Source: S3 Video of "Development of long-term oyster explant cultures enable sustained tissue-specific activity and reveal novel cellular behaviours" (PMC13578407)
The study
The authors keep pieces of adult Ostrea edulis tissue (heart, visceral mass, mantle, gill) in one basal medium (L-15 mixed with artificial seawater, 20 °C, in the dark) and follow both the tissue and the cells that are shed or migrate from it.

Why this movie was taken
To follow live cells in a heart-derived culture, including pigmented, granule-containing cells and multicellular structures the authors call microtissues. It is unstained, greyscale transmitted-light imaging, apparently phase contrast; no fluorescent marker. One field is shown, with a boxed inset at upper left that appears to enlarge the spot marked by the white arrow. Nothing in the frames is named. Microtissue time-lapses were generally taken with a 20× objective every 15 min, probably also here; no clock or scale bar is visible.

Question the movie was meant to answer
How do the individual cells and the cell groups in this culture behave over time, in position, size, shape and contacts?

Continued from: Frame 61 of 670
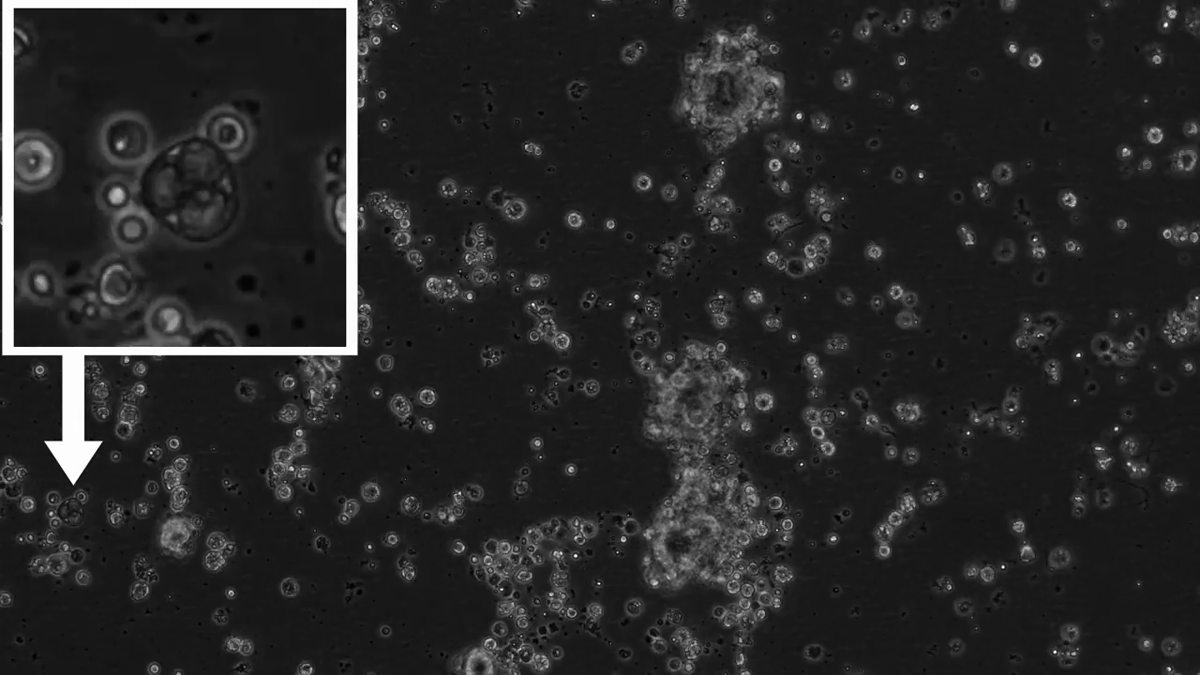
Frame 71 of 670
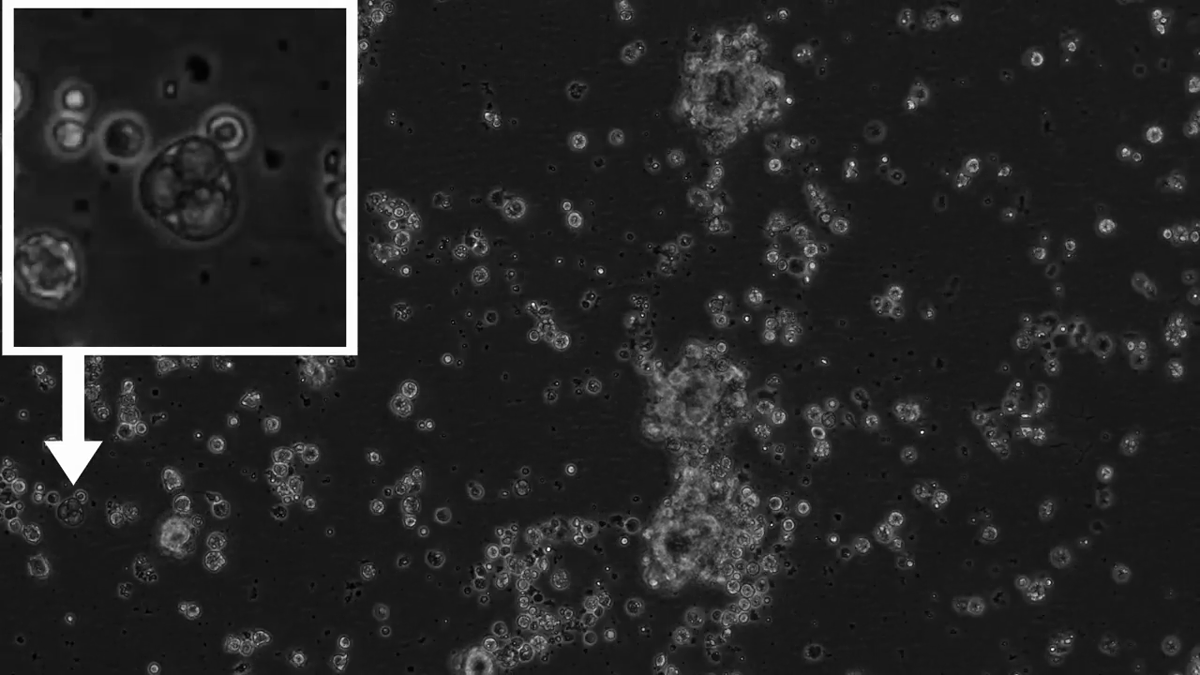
The compartmented body has kept its two upper neighbours while nearly every other nearby cell was replaced, so those two contacts, or their hold on the dish, are stronger than the rest. The two small cells beside the body were not adhering to it: they leave together and end beyond the dark round cell, if the brighter lower one is still the same cell. A dark, probably pigmented cell, a smaller bright cell touching it and a granular cell appear below, then are gone.

A large round cell that arrived with them probably remains, its rim changing from smooth to rough and beaded, perhaps from shifting inclusions, rotation or focus. It and the small pair make their last move in the same direction over about the same distance, which favours drift over crawling. The body shows no rotation or division, and the large microtissues stay anchored while loose cells rearrange around them.

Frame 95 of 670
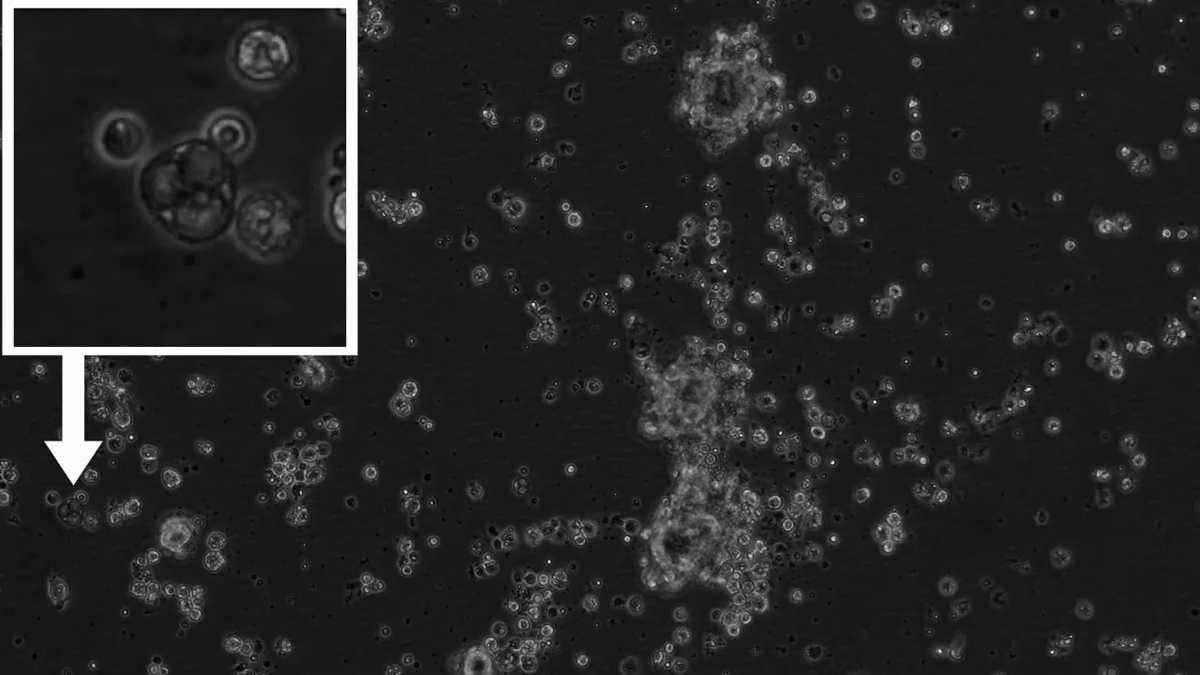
The compartmented body and its two upper neighbours hold their places with no other cells pressing on them, so crowding or wedging, which I offered earlier, is not needed to keep them there. The small pair and the beaded cell leave, granular cells pass through, and for a while the trio stands almost alone with its spacing unchanged. Firm attachment to the dish, to each other, or both remain possible, since nothing now pulls on them as a unit. A granular round cell finally comes to lie against the body's free side; whether it adheres or is only passing is unclear.

The dark round cell's bright inclusion shifts and fades while the cell stays put, which suggests internal movement or rotation, with focus contributing. The body's compartments show no division or clear rearrangement.

The lowest microtissue is gaining cells: the round cells docked along one flank are joined by more, building a cuff that reaches beyond its base, while loose cells on its other side thin out. Retention of passing cells, through adhesion or simple obstruction of drift, explains this better than division, which is not evident. The microtissue cores stay anchored.

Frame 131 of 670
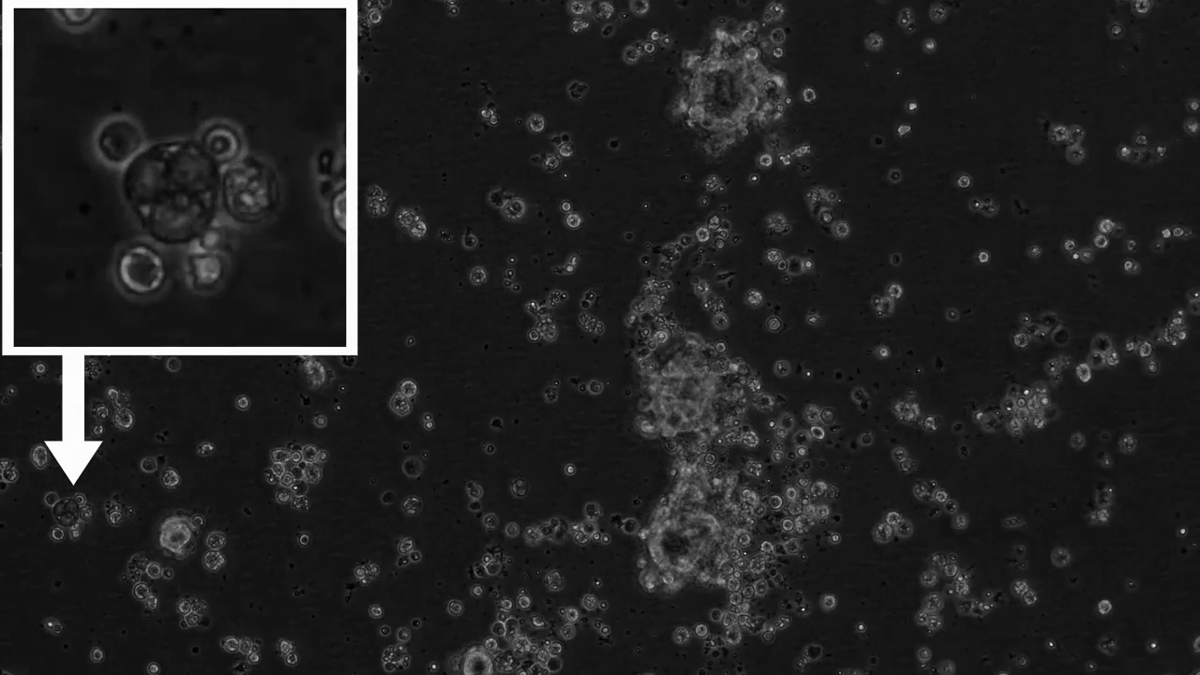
The granular cell that had just reached the compartmented body is retained, so the stable trio gains at least a temporary fourth member. It shifts along the body's side until it lies just beneath the flank cell, and its margin goes from round to broad and angular, then compact again. That sequence suggests a lamella probing and retracting, so this cell probably crawls into place, although tilt or focus could contribute. A bright round cell touches the same spot and is gone soon after, so contact alone does not ensure capture. Later a short chain, including a bright cell and a boxy cell, arrives and ends beneath the body, already rearranged. The body's compartments look more finely divided at the end, probably from rotation or focus; division is not evident.

The microtissues stay anchored, but the middle one reorganises inside: the darker gap in its centre gives way to an even mosaic of bright-edged units, as if cells closed in over it, though focus could contribute. Loose cells form a strand along its upper edge, more collect along the lowest microtissue's flank, and others gather into a denser clump well away. Local aggregation is therefore reaching beyond groups of a few cells, through adhesion, drift or both.

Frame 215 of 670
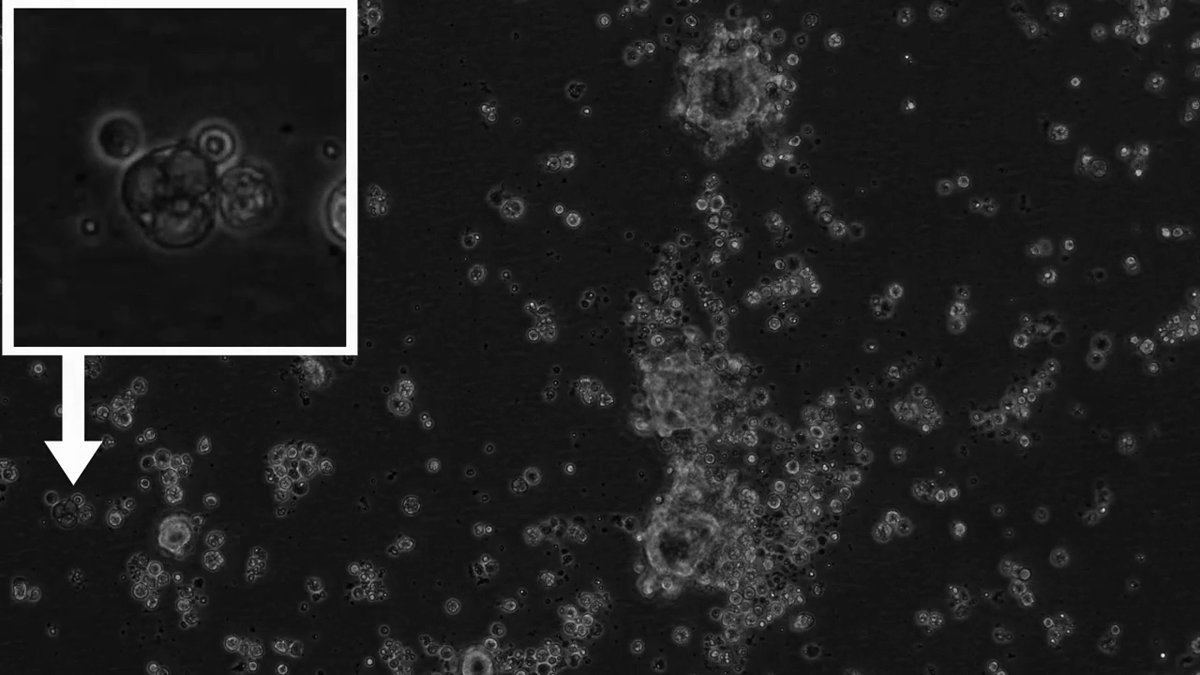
The lowest microtissue is now gathering a broad apron of cells along one flank, the clearest net recruitment so far. The cuff begun there thickens and spreads outward most of the way through the interval, then stops growing, and its cells remain round and individually distinct. They are collecting around the tissue without visibly merging into it. Weak adhesion, crawling toward the mass, or drift trapped by a fixed obstacle could each explain this; division is not evident. Cells also fill in around the strand above the middle microtissue.

The lowest core itself is being organised: a smooth bright rim closes into a loop around its dark centre where the tissue had been ragged. Compaction, or cells arranging themselves around a cavity, could do this. The uppermost core's dark centre also begins to widen.

The separate clump behaves differently: it lengthens into a curved chain, reaches a small neighbouring cluster, then parts, leaving a shorter strand. Its cells probably cling strongly enough to be drawn out together, by flow or crawling, but not to hold the bridge.

Around the compartmented body, the chain beneath soon leaves, while the granular cell stays, briefly becoming angular and then rounding again. Its retention supports selective adhesion, to the body or the dish.

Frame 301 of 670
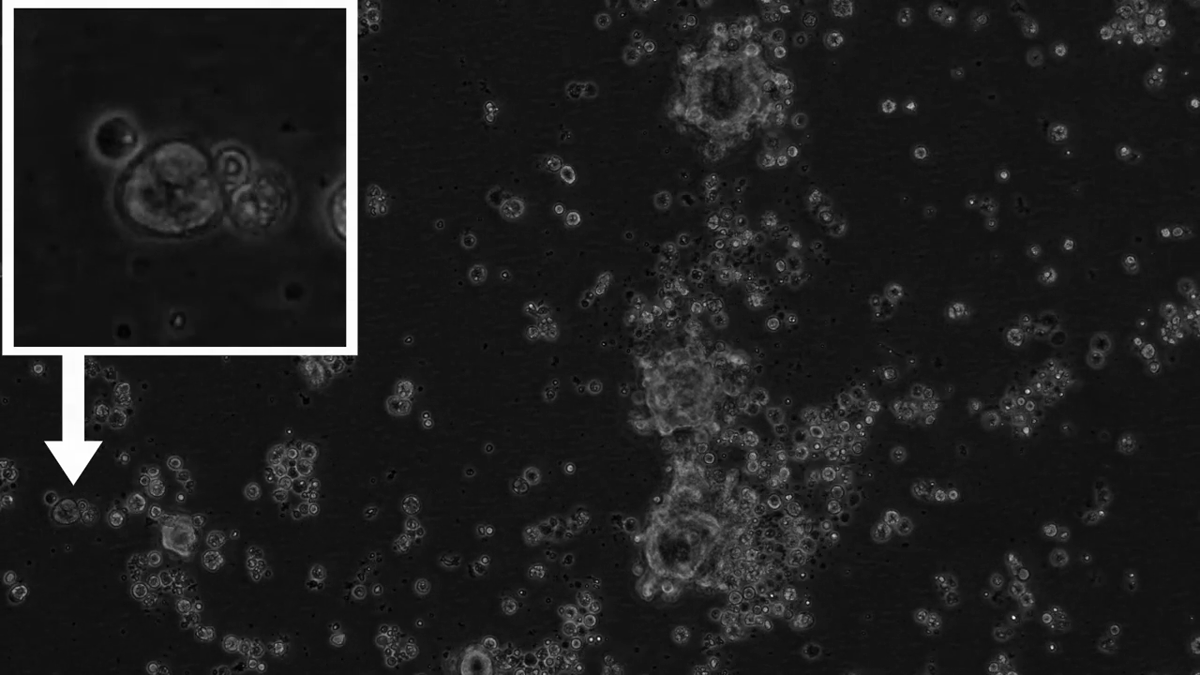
The compartmented body is reorganising inside. The sharp walls between its three large compartments break up, several smaller lobes appear around a dark branched gap, and by the end the contents are more evenly granular. Some turning of the body contributes, but it does not explain the lasting loss of the walls. Merging of vacuoles, tighter packing of enclosed cells, or subdivision could each look like this. The body becomes oval and covers roughly a tenth more area. Its ring-shaped flank cell slides into the gap between body and granular cell, ending partly over the latter, which turns angular, then flatter and hazier, as in renewed spreading. The dark round cell keeps its place.

Nearby, a large bright rounded structure, a big cell or small microtissue, abruptly becomes more angular at the end and shifts slightly to one side. An irregular granular cell has just come to lie against its opposite margin, so contact with or pressure from that neighbour explains the change better than tension arising within it.

The lowest microtissue's apron draws in its outer border, so recruited cells are being compacted, and the uppermost core's dark centre widens further. Above the middle microtissue, the narrow strand gives way to a broader, loose cluster. All three cores stay anchored.

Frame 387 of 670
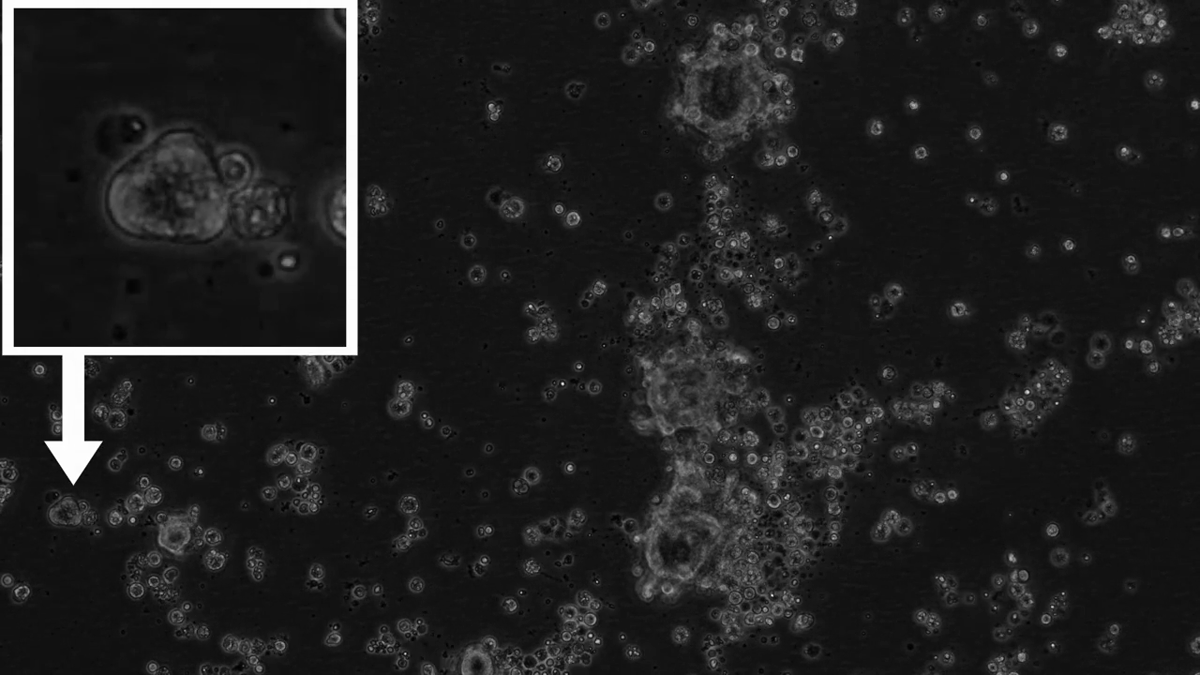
The compartmented body is changing from a compact oval into a broader, three-cornered form. Its covered area expands gradually by roughly a third while the last internal boundaries fade into a more even granular texture. No loose cell presses on it, so crowding cannot explain this. Spreading and flattening, swelling or growth could each enlarge it; the uneven outline favours local attachment and tension, and weakens the idea of a rigid foreign organism, though not of a growing one. Neither division nor fusion can be made out.

The flank and granular cells stay attached, the latter becoming more sharply bounded. The bulging side approaches the dark round cell, which looks less distinct, perhaps partly covered or out of focus. A passing granular cell is not captured.

The bright structure nearby rounds up again early in the interval, as the irregular cell against it draws aside, so its angular form was a passing deformation by a neighbour. The lowest microtissue's apron loosens in places while a neighbouring clump becomes denser: compaction is not one-way. The cores stay anchored, but the dark centre of the uppermost keeps widening, which could mean hollowing, thickening or a change in the tissue's contents.

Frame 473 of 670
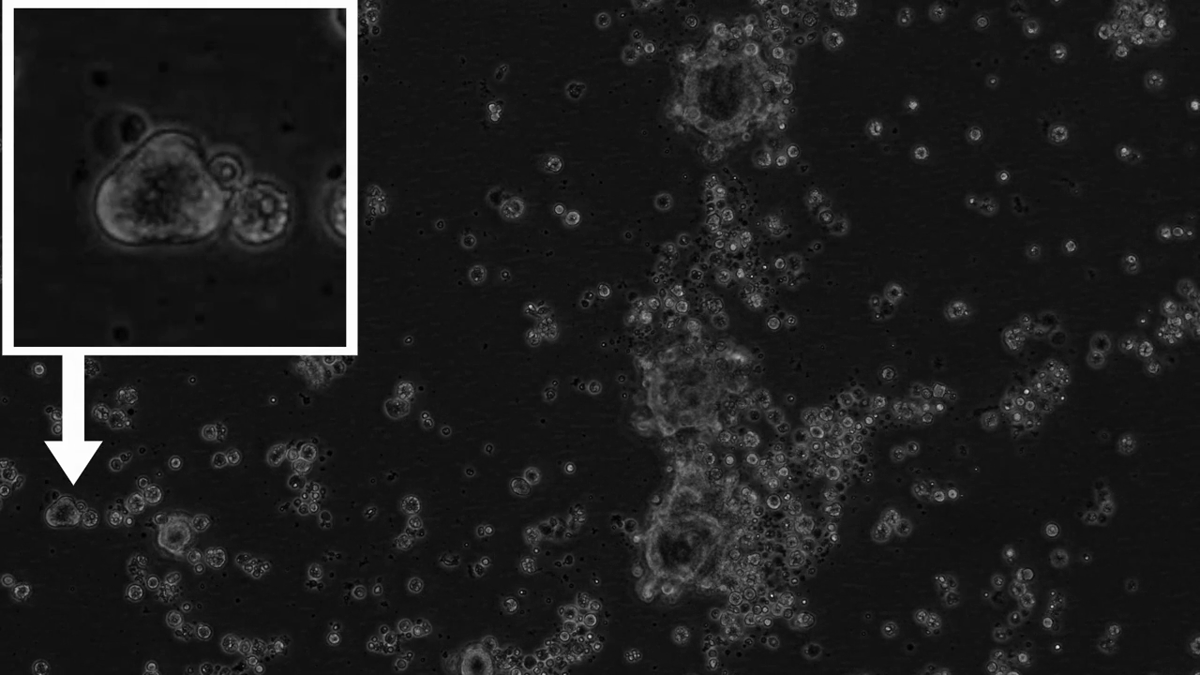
The three-cornered body keeps its form while still enlarging slowly, by about a tenth in covered area: it gains width, its base flattens, and its corners persist with no neighbour pressing on them. Lasting corners fit a shape held by adhesion and cytoskeletal tension, though swelling or growth inside such a shape could add the area. Its dark granules now lie mostly centrally inside a paler margin, as when organelles stay in the thick middle of a flattened cell, though a small enclosed group could look similar.

The granular neighbour rounds up, its inclusions becoming distinct, and its broad contact with the body narrows almost to a point while the flank cell stays in the notch. This probably reflects retraction of the neighbour's edge. A passing granular cell is again not captured. The dark round cell remains visible beside the body, so it was not engulfed.

The lowest microtissue's apron closes the gap to the neighbouring clump, forming a continuous arm of still-distinct cells, through adhesion, crawling or drift. The cores stay anchored, and the dark centre of the uppermost grows by about a fifth, faster than before, so remodelling inside the tissue continues while the loose cells around it settle.

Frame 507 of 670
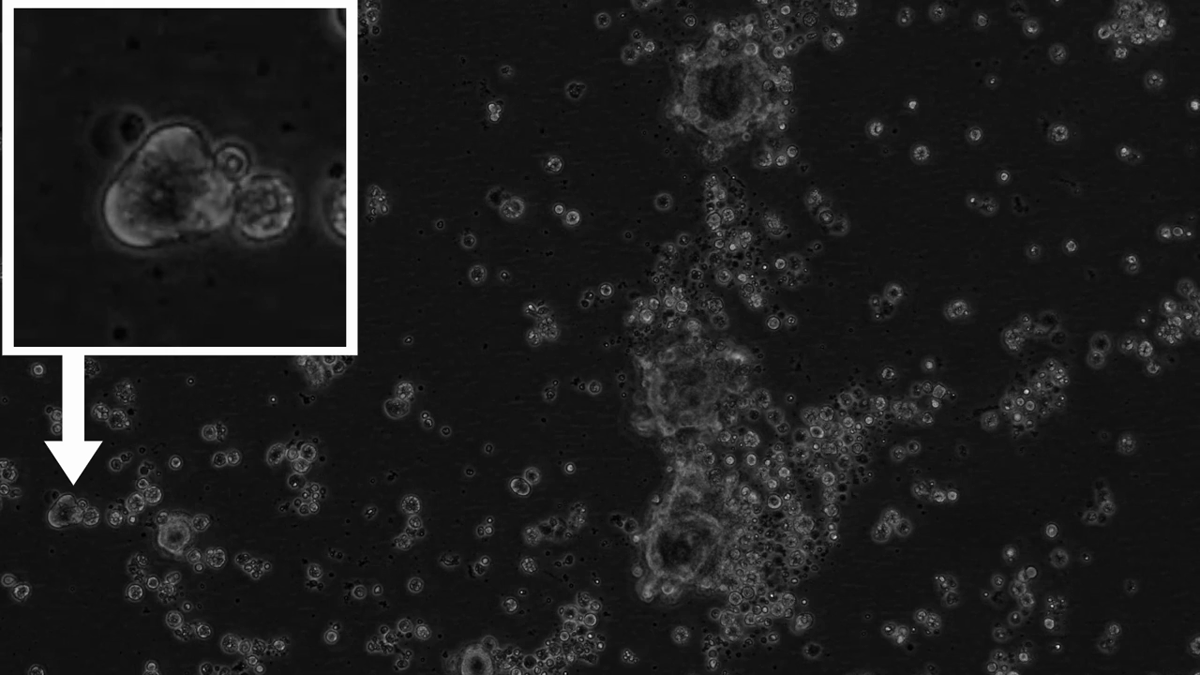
The compartmented body stops holding its three-cornered form and reshapes toward its attached neighbours. It stays nearly static for most of the interval, then quickly draws in its far side, lifts its lower near corner and fills a paler, rounded lobe against the granular cell. Their narrow contact broadens again. The flank cell shifts slightly outward from the notch, as if the body pushes it, but stays attached.

Retraction on one side with bulging on the other fits polarised contraction and protrusion, probably actin-driven, better than swelling or drift, because the body's width barely changes and the granular cell keeps its round form. The lobe could instead be one member of a small group coming into view, or a tilted edge. Neither division nor fusion is evident, and the dark round cell remains separate behind the body.

The lowest microtissue's apron and its arm persist as distinct cells around fixed cores, with no clear net gain, so recruitment there has slowed or is balanced by loss.

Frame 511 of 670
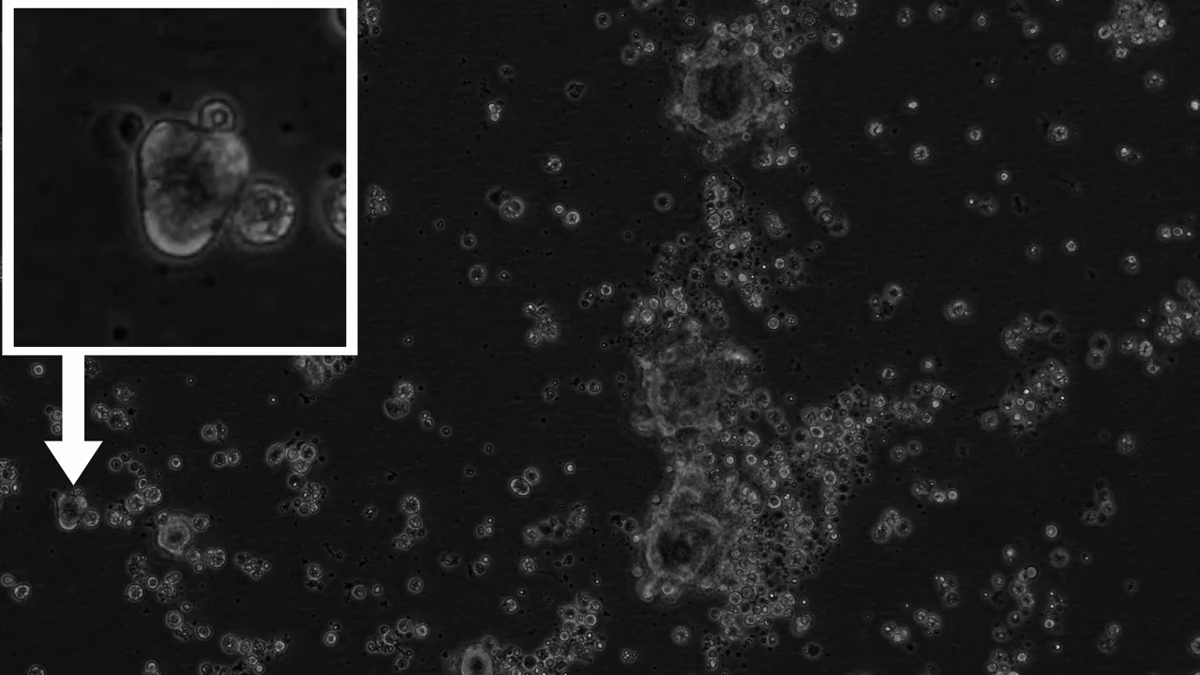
The compartmented body pivots on the spot by roughly 40 degrees and carries its flank cell with it, so their adhesion holds while the contact with the granular cell slips. The bright rim swings from the body's far corner to its base, the pale lobe moves up past the granular cell, and the flank cell travels through a similar angle to sit on top. The body now stands taller than wide, but most of that is turning rather than growth.

The granular cell and dark round cell barely move, and loose cells across the field keep their places, which argues against flow. Probably the body released some edge attachments, and uneven cytoskeletal tension swung it around those that remained. This weakens my last reading: the drawn-in side and lifted corner may have been partly the start of this pivot. A shallow cleft beside the flank cell could be a fold or a boundary within a small group; division is not evident. The large microtissues are unchanged.

